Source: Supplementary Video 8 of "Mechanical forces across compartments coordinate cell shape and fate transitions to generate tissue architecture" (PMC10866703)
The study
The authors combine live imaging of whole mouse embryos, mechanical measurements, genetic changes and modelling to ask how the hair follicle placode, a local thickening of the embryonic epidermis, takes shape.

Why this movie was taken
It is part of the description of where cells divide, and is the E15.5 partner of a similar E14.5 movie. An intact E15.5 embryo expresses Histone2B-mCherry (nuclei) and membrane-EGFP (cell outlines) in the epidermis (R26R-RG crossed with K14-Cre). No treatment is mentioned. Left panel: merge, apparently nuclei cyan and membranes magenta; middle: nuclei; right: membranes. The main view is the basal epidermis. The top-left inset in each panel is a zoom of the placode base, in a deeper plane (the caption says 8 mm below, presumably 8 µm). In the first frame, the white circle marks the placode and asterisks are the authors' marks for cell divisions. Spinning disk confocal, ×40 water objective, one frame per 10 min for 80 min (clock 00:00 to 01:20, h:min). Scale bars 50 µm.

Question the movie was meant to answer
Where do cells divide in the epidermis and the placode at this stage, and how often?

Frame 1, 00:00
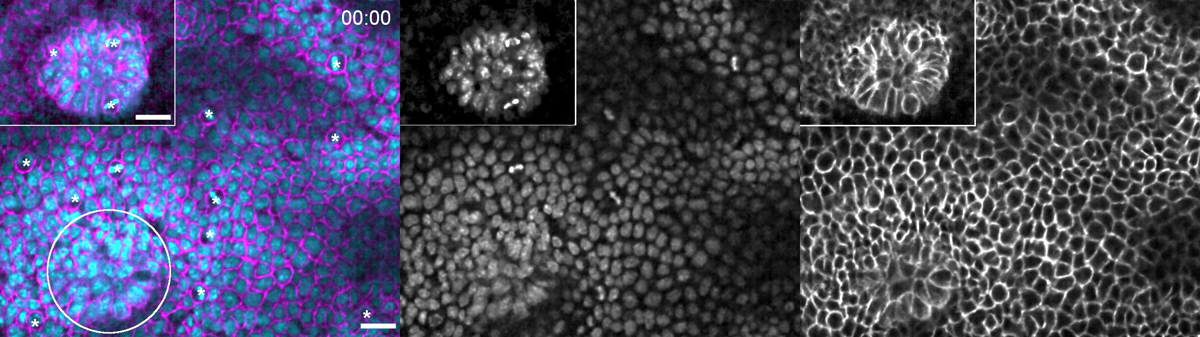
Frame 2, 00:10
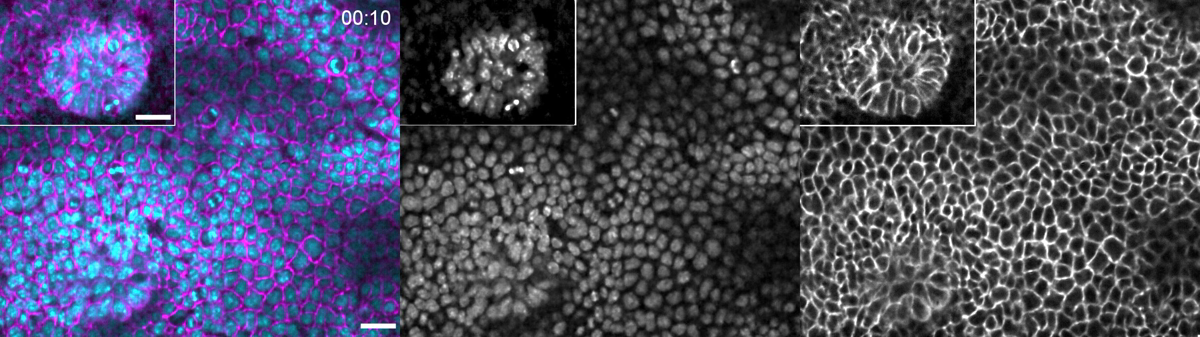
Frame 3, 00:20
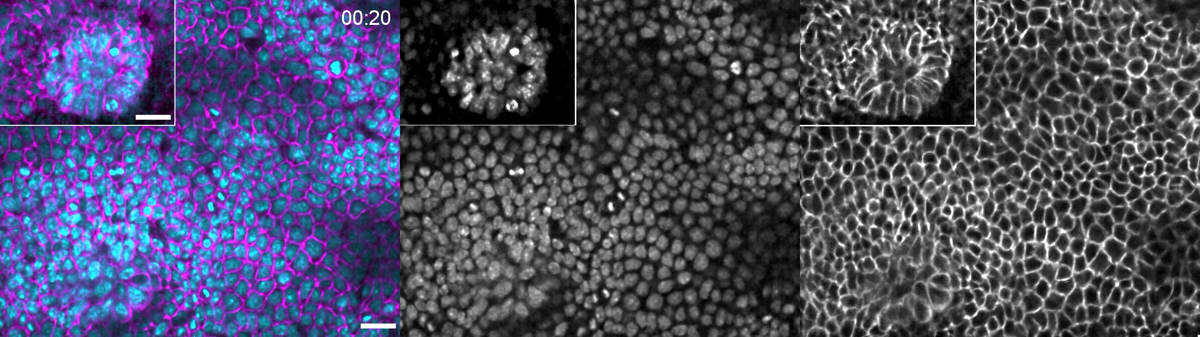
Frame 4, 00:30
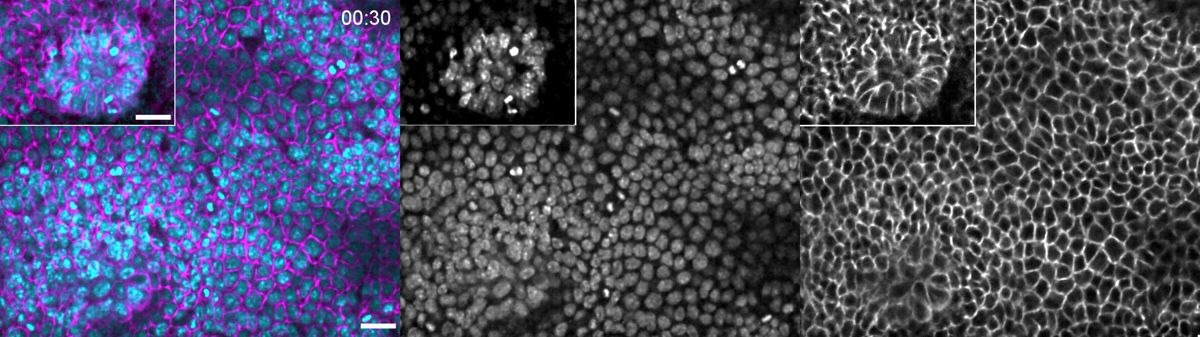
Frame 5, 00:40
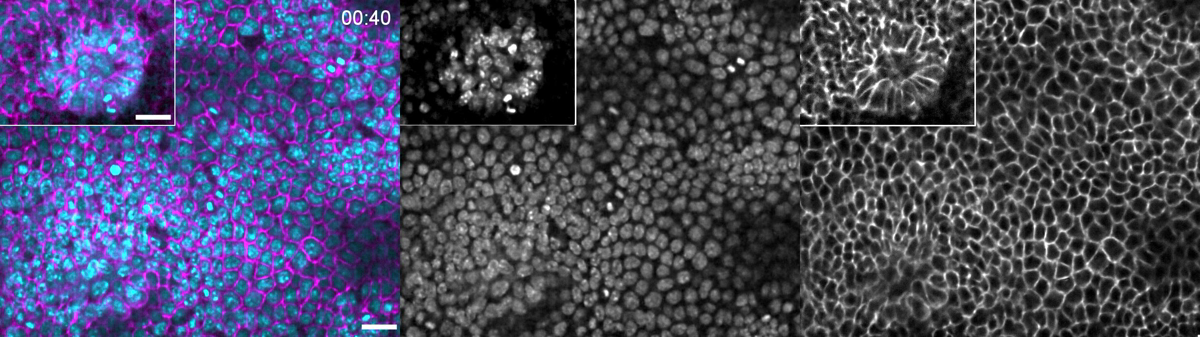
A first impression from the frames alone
A starting group of mitoses completes, but almost no cells enter mitosis after it. Seen: eleven marked cells are in mitosis at 00:00, about seven have divided by 00:20 and an eighth by 00:30. No convincing new plate or newly rounded cell appears between placodes up to 01:20. Inference: if mitosis lasts an hour or less, eleven at once predicts about as many new entries in 80 min, so entry seems to have paused while cells already committed could finish. This resembles a G2 block from light, oxygen, temperature or handling stress. A natural wave of division is a less likely alternative. It matters because a division rate taken from this movie would depend on when it was measured. Membrane-EGFP dims late and hides rounding, but a chromatin plate should still show.

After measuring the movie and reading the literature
Cell division stalls in the imaged embryo skin
In one 80-minute film of living mouse embryo skin, 9-10 of 11 dividing cells split, no clear new division began in the filmed plane, and 7 of those 11 still had tightly packed chromosomes at the end, so the film probably does not show the normal rate of division.

The cause is untested: these files contain no oxygen, ATP or light-dose control, and only one plane. What can be seen is as follows.

The first reader said that the starting mitoses finish and almost none follow. This holds in the filmed plane of one E15.5 embryo. Of eleven marked cells between placodes, nine or ten separate by 00:20-00:30, and one keeps a plate and becomes a bright ball. I found no convincing new mitosis from 00:20 to 01:20. The tracker does not cleanly separate the weakest marked cells from interphase nuclei, so this rests also on looking at chromatin and membrane shape.

The reading as a G2 block is incomplete. At seven of eleven sites the chromatin is still compact at 01:20, mostly 50-60 min after separation; up to three others weaken and may have decondensed or left the plane. Ordinary nuclei become clumpy over the field. Their texture index rises by a quarter while membrane sharpness is flat, although nuclear area does not shrink and contrast with the background falls. Membrane EGFP falls by 47%; H2B-mCherry does not.

The stop in entry does not repeat: cells still round up late in two membrane movies. Failed progression repeats in two of three movies. In E14.5 Movie 7, at least six of nineteen marked cells are still rings or plates at 80 min; many others are lost when the plane changes. In Movie 1, four late-rounding cells stay round for about 100-150 min, whereas early round cells changed within about an hour. Movie 2 is inconclusive, since its early cells were also round for at least 50 min. Late cells were chosen by eye.

I favour general decline of the isolated embryo, probably oxygen or ATP shortage, at about 50%. Such deprivation gives similar chromatin in cultured cells, and anoxia arrests worm embryos with condensed interphase chromatin. However, anoxic worm cells stop before anaphase, unlike here, and EGFP does not fall in Movie 7. Light damage is a strong rival at about 30%, since blue light is reported to block entry.

The source passages, Fig. 5, Extended Data Fig. 6, legends and review passages do not mention stalling. The spatial claim also rests on fixed Ki67 and is not overturned. A division rate from this movie after about 00:30 would be unreliable. Phospho-histone H3 at 0 and 80 min, with and without light and extra oxygen, would decide. This is a caution about a known kind of stress response, not new biology.

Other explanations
1. Phototoxicity, about 30%. For: 488 nm light is reported to inhibit mitotic entry dose-dependently and prolong mitosis (stated in PMC10620154), which fits entry stopping; EGFP falls 47%. Against: field-wide clumping is not its usual sign (inference); mCherry does not fall. Not separable from rival causes without a light-dose control.
2. Pure G2/antephase block in otherwise healthy cells, about 7%. For: 0 clear new entries while 9-10 of 11 segregate. Against: 7 of 11 stay condensed, 1 collapses, interphase nuclei change. 3 of 11 weakening sites leave it possible for some cells.
3. Focus, display or out-of-plane mitoses, about 8%. For: single plane, falling contrast, unchanged nuclear area, weak mitoses not separated by the detector. Against: compact daughters followed for about 50 min; membrane sharpness flat.
4. Natural wave of division, about 3%. Does not explain condensed daughters or clumping.
5. Normal slow telophase, about 2%. In E16.5 explants anaphase is short and reorientation mostly ends in 30 min (PMC6959978); decondensation time was not given in passages read, so no strict control exists here.

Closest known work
All opened as passages, not in full. Nearest: PMC4635527, 1 h oxygen/nutrient deprivation gives compact chromatin with voids in HL-1 and H2B-mCherry HeLa cells; same look and time scale, but cultured cells and nothing on division in the passages read. 
PMC3694102: ATP depletion compacts interphase and mitotic chromatin; HeLa, no progression data. 
PMC1343549: anoxia arrest in worm embryos; same combination of arrest and interphase condensation, but stops before anaphase. 
PMC10620154: light prolongs mitosis in RPE1 cells. 
PMC6959978: live E16.5 mouse epidermal divisions; comparison for timing. 
Left as new: only the occurrence in whole-embryo epidermis imaging, including compact daughters at 7 of 11 sites. Six searches found no such report; they cover titles and abstracts only.

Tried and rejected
Automatic round-cell detection in Movies 1 and 2 failed (a check printed nothing; a check picked ordinary cells and clock digits), so cells were picked by eye. Late cells were picked because they were round late, which favours persistent ones; no stall rate is claimed. Per-frame bright counts and late segmentation counts are not mitosis-specific and fall with contrast, so they were not used as cell counts. Narrowed on re-check: 'daughters never decondense' is now 7 of 11 sites, and Movie 2 is now inconclusive rather than supporting. Acid quenching of EGFP cannot be told from bleaching.

